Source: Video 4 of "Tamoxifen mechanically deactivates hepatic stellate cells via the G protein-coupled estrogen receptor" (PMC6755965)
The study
The authors culture primary, culture-activated human hepatic stellate cells (fibroblast-like liver cells involved in fibrosis) and test how tamoxifen, which can act on nuclear estrogen receptors (ER) and is also an agonist of the G protein-coupled estrogen receptor (GPER), affects their mechanical behaviour.

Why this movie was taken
It is one of a set of migration movies on polyacrylamide gels of dual rigidity; the others in the 10-day set are control, tamoxifen alone, and tamoxifen plus an ER antagonist. Here cells had 10 days of tamoxifen (5 µM) together with the GPER antagonist G15 (1 µM). Single greyscale panel; no fluorescent marker is described, and the exact imaging mode is not given in the text available. The bar below the image marks the gel: soft on the right, stiff on the left, with the arrow pointing towards stiff. The printed clock runs from 00:00 to 04:45, read as hours:minutes, over 20 frames (about 15 min apart). No scale bar is seen.

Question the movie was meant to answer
How does a cell given tamoxifen plus the GPER antagonist behave on a stiffness gradient, and does it move in any particular direction?

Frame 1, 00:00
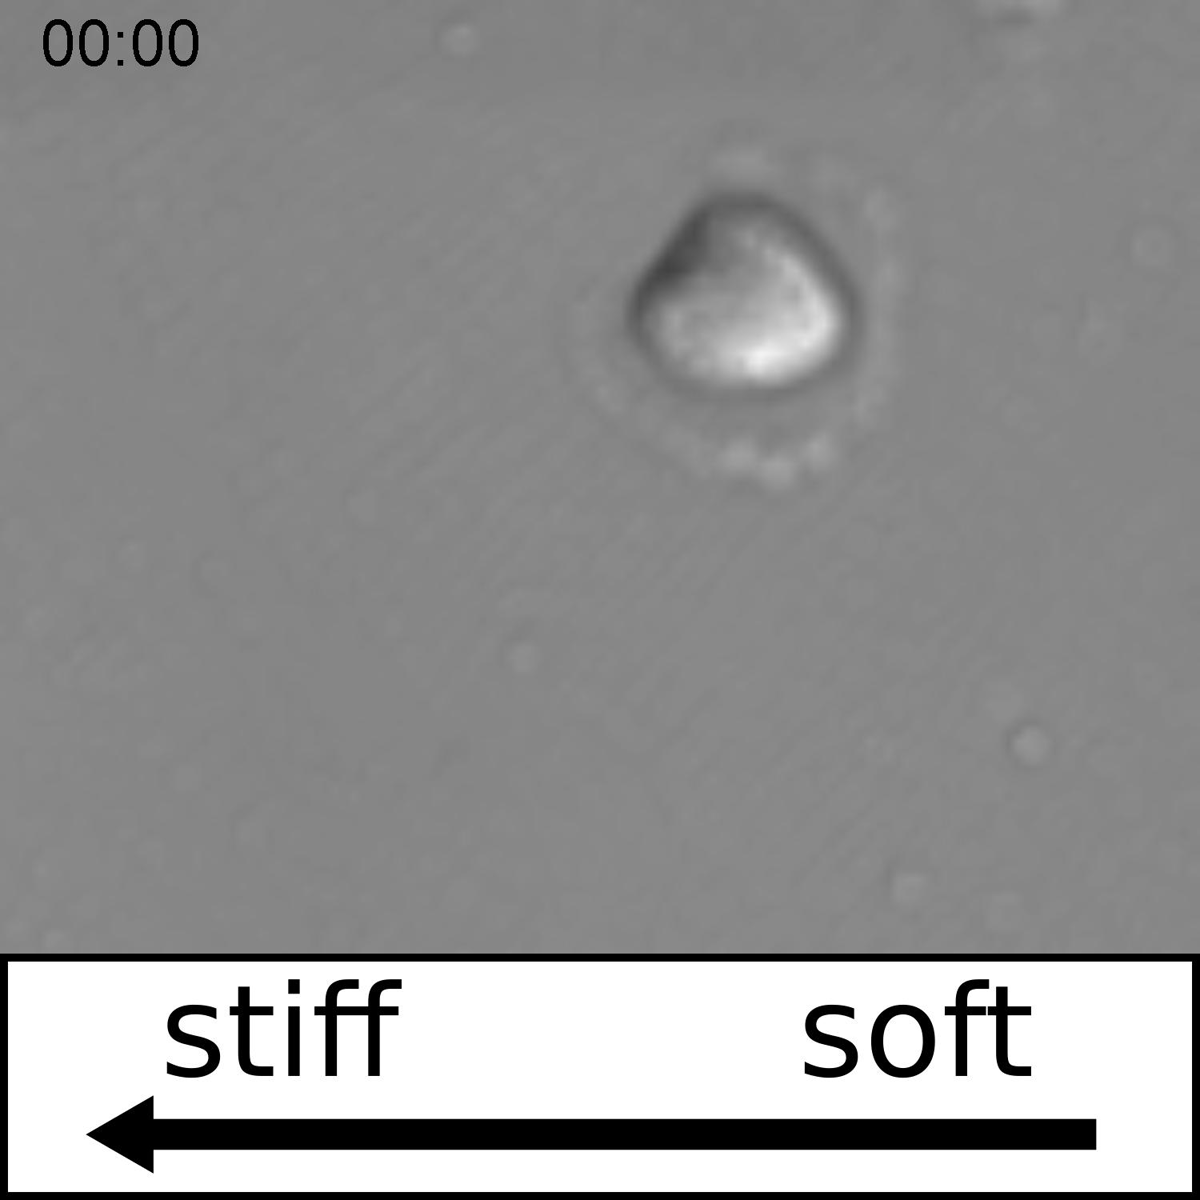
The system is one activated human hepatic stellate cell, a contractile, fibroblast-like cell that probes the stiffness of its surroundings. Such cells grip the matrix through integrin adhesions, and myosin II pulls on those adhesions through actin filaments. From work on other mesenchymal cells, a stiff substrate resists this pull, so adhesions and protrusions are reinforced on that side and the cell can drift towards it (durotaxis). RhoA signalling sets much of the contractile force, so a drug that lowers it could blunt both the sensing and the movement. Tamoxifen could act here through nuclear ER or through GPER. G15 blocks GPER, so if tamoxifen acts mainly by that route, this cell should keep its ability to move towards stiff gel; if not, it should wander or stay put.

At the start the cell is compact and poorly spread, its thick, rounded-triangular body giving strong contrast against the gel. A faint, granular rim surrounds it, most distinct on the flank lying across the gradient and on the soft-facing side; this is probably a thin lamella with small ruffles, though an optical halo could contribute. No dominant protrusion points to stiff gel, so the cell has no clear front yet, and one frame cannot reveal direction.

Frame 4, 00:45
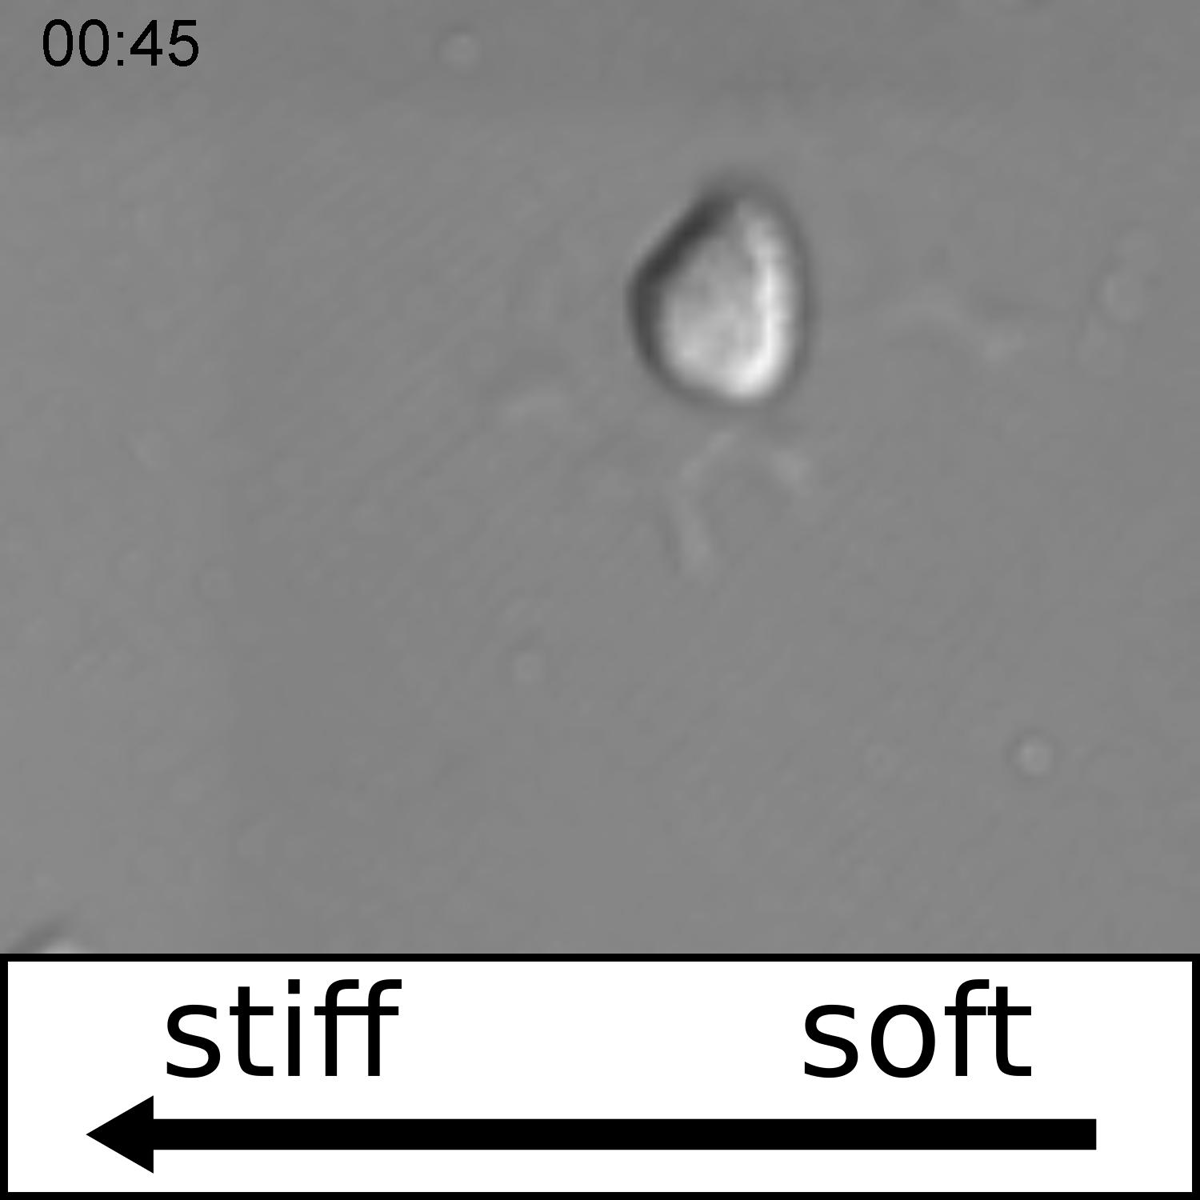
The cell is probing the gel in several directions without committing to a front. The continuous rim has given way to separate thin processes that shift or are replaced within about 15 minutes. They appear first mainly on the flank across the gradient, then more clearly toward soft gel, and now as a branched extension on the flank, with only faint ones to either side. These rearrangements make the earlier lamella reading more likely than a halo. Probably actin polymerisation pushes the processes out, but their adhesions do not mature enough to hold them.

The body first narrowed and rounded, then lengthened across the gradient. Its soft-facing edge drew in while its stiff-facing edge stayed nearly fixed, so the small shift of its centre toward stiff reflects reshaping, not yet migration. Cortical myosin II could have pulled in a weakly held edge, and soft gel would make such slippage easier, but a chance retraction would look the same.

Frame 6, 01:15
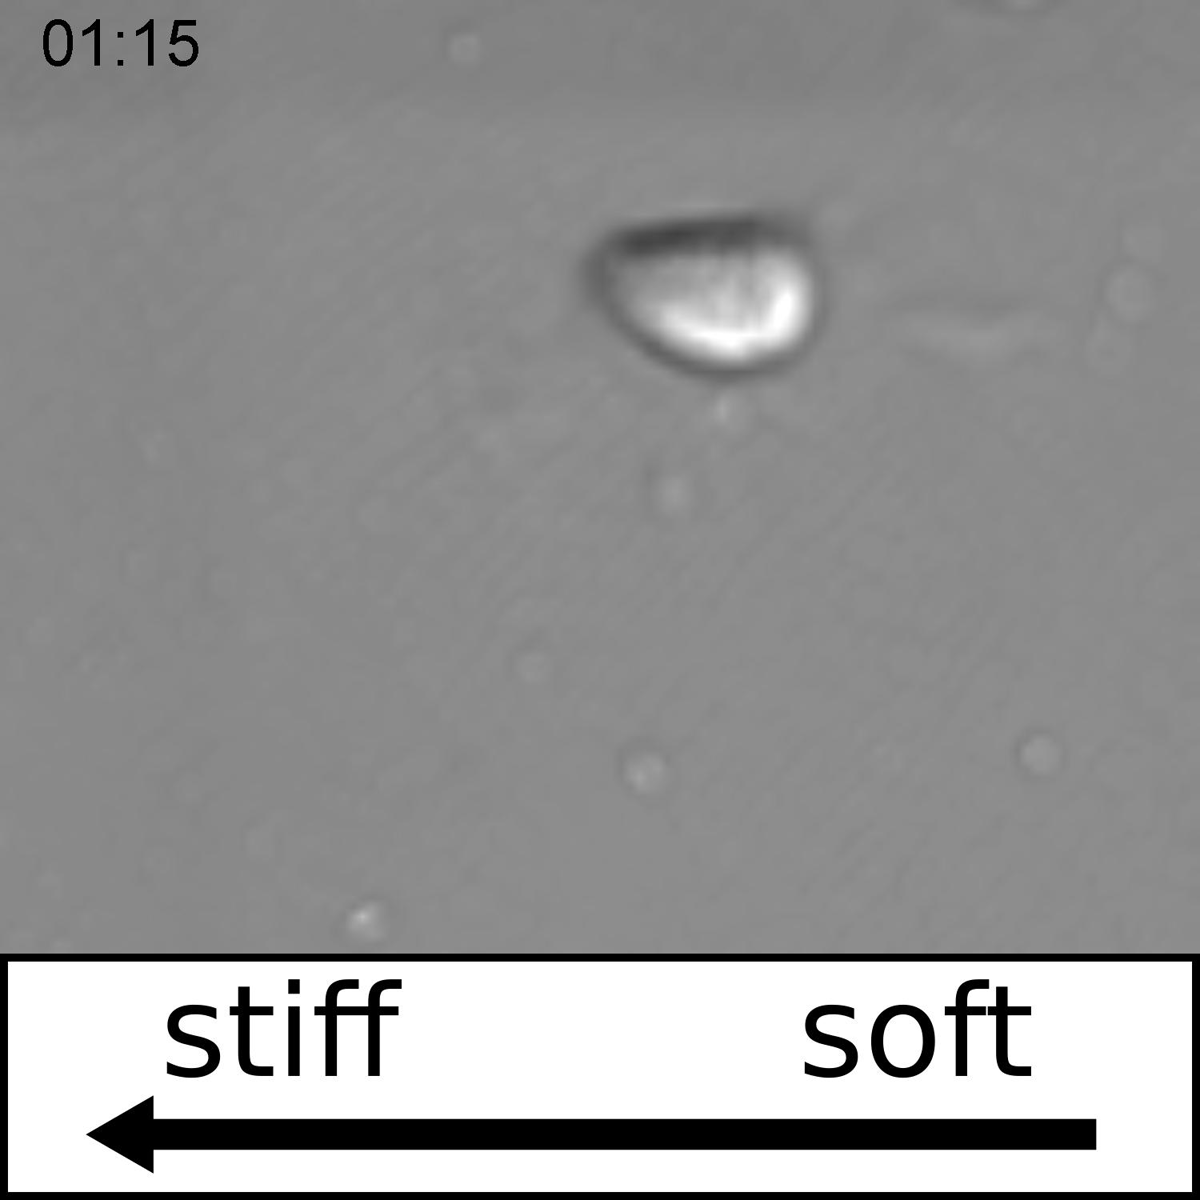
The cell has turned its long axis from across the gradient to along it, without travelling far. Its body first broadened toward soft gel; by 01:15 that edge had partly drawn back, the end pointing across the gradient had pulled in, and a tapered end had extended toward stiff gel. Actomyosin is probably shortening the cortex across the gradient and redistributing the body's volume along it. The stiff-facing taper could be an emerging front, but the body has swung both ways within half an hour, so this does not yet show durotaxis.

The flank processes are mostly withdrawing: the branched extension became two short prongs, then only faint spots, which may be residual tips or debris. A faint strand toward soft gel, apparently separate from the body, remains throughout. If it is a cell process, turnover is less uniform than I suggested, and the cell may keep a soft-side attachment while its opposite end extends.

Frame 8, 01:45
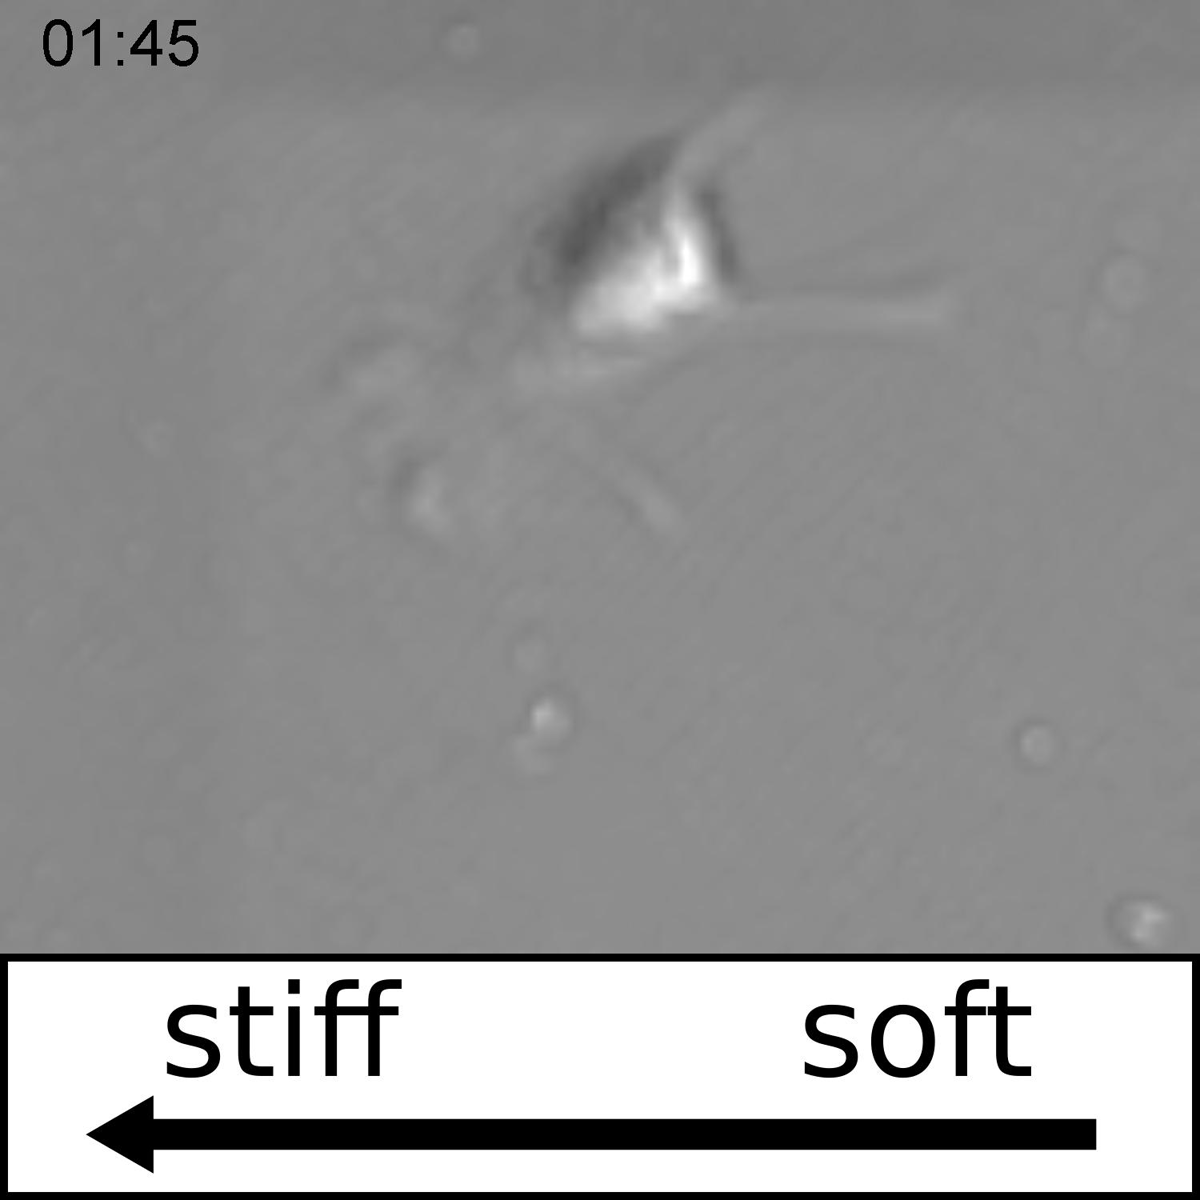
The cell is flattening out of its compact state and, for the first time, taking on a front-and-rear shape. By 01:30 the body has lost its smooth outline and become angular. By 01:45 a thin sheet with ruffle-like folds fans out from its stiff-facing side and the adjoining flank, beside a thin process near one of the earlier spots. Actin assembly is probably driving this sheet.

The soft-facing edge is now drawn straight between two narrow processes, as expected if actomyosin pulls against anchored points. One process continues the strand toward soft gel, so that strand was very likely a cell process. Its outer tip has moved closer to the body, which suggests a shortening, trailing tail.

The body has moved a fraction of its length toward stiff gel, but also sideways, away from the flank part of the sheet. This fits early migration toward stiff gel with GPER blocked, though one spreading episode could arise by chance.

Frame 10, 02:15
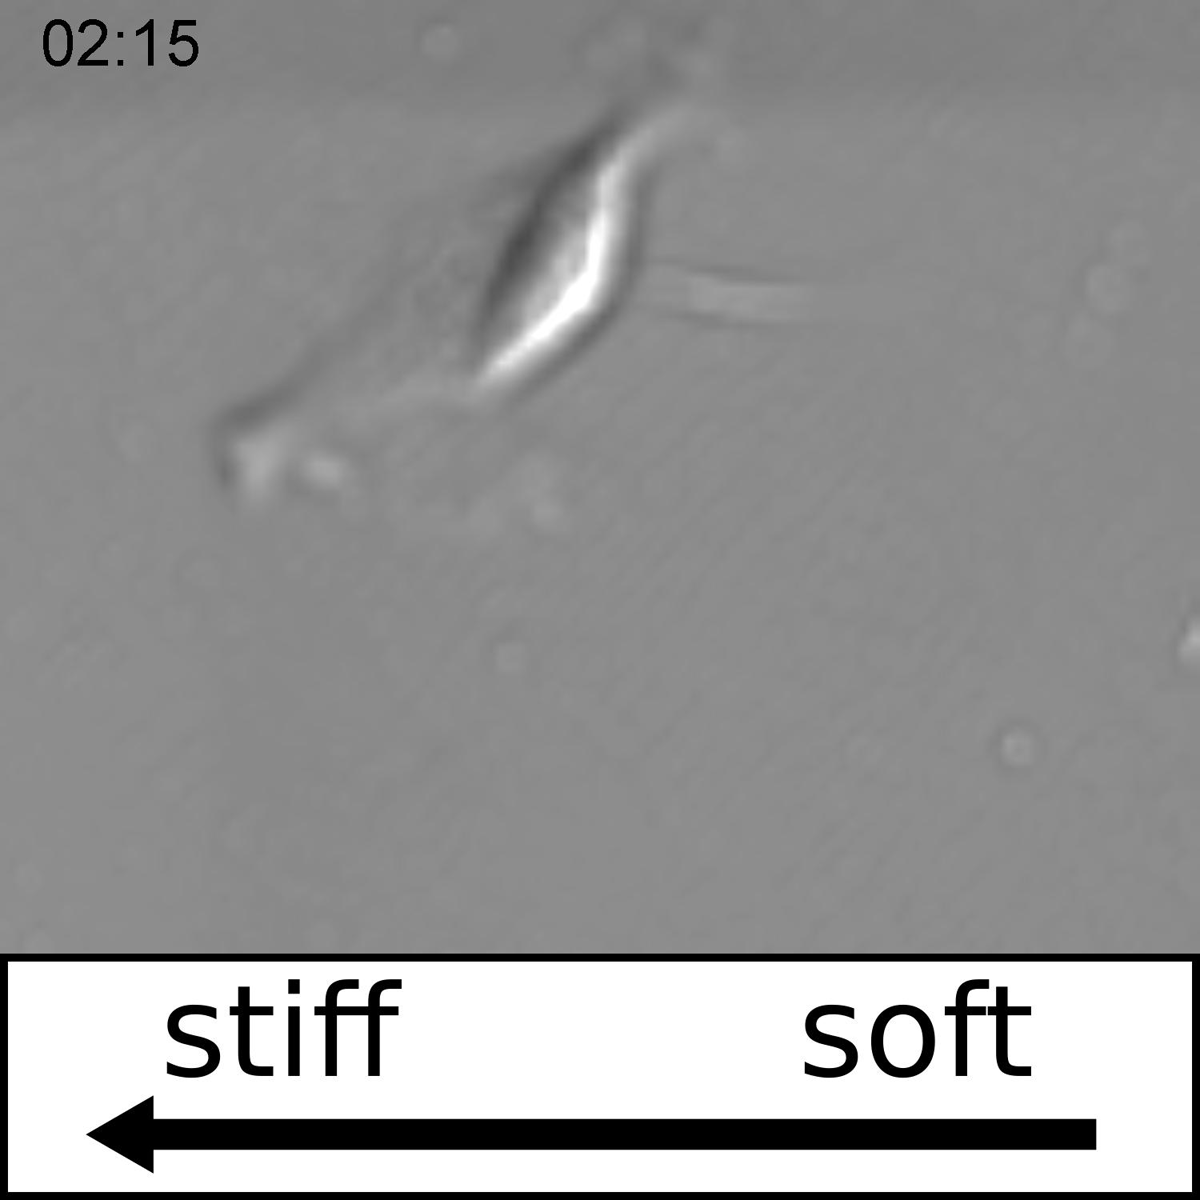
The cell is now polarised, with its thin sheet leading toward stiff gel and its body following. At 02:00 the sheet has a broad, ruffled margin that sweeps from the stiff-facing side round the flank. By 02:15 its stiff-side tip has advanced furthest, while the flank margin has thinned to faint patches and the flank process has gone. Actin assembly is probably becoming concentrated at one front, where adhesions hold better.

The body has narrowed into a spindle lying obliquely to the gradient and has moved toward stiff gel, even after allowing for a small drift of the whole field. The sheet's straight outer edge suggests tension between the front and the body, so actomyosin is probably pulling the body forward. The soft-side tail is fainter and shorter in its visible part, as expected if its adhesions are weakening.

Forward body movement supports migration more strongly than the earlier reshaping, but the front also points partly across the gradient, and one cell cannot establish durotaxis or show that blocking GPER preserved it.

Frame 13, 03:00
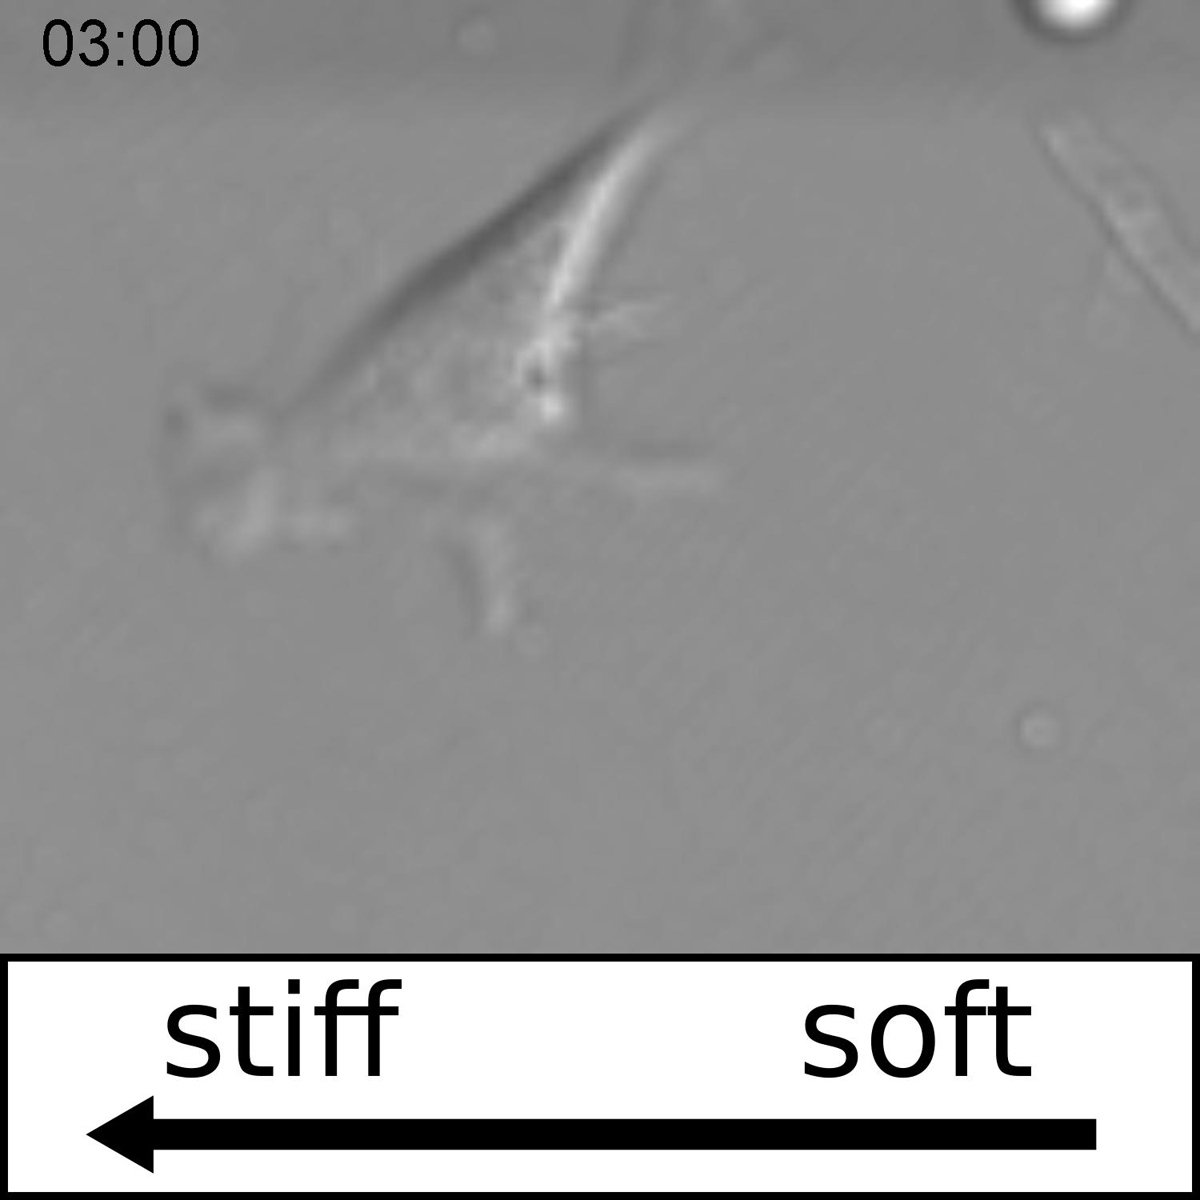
The cell is now spreading into the sheet it laid down, changing from a thick spindle to a flat triangle. Its strong edge contrast fades first, by 02:30, and a granular interior appears, so the body is thinning as its contents move forward. The front rounds into a thick knob at 02:30 to 02:45, then flattens into ruffles by 03:00, while advancing modestly toward stiff gel. The body hardly travels until 02:45, then its bulk shifts both toward stiff and across the gradient. The long straight stiff-facing edge between the front and the trailing end probably carries actomyosin tension.

The soft-side tail shortens and by 03:00 is reduced to fine strands, probably retraction fibres left as adhesions release. This supports the trailing-tail reading.

By 02:45 a new process reaches toward soft gel from the corner near the flank, and by 03:00 another extends from the flank, so protrusion is less confined to one front than I suggested. The first then lengthens mainly because its tip stays put while its base moves away, which suggests a probe that has gripped the gel.

At 02:30 a blunt process, probably from a neighbouring cell, enters on the soft side, pointing at this cell across a gap of more than a cell width. By 02:45 it has swung aside without touching. This cell had already polarised toward stiff gel, so the visible process did not start that.

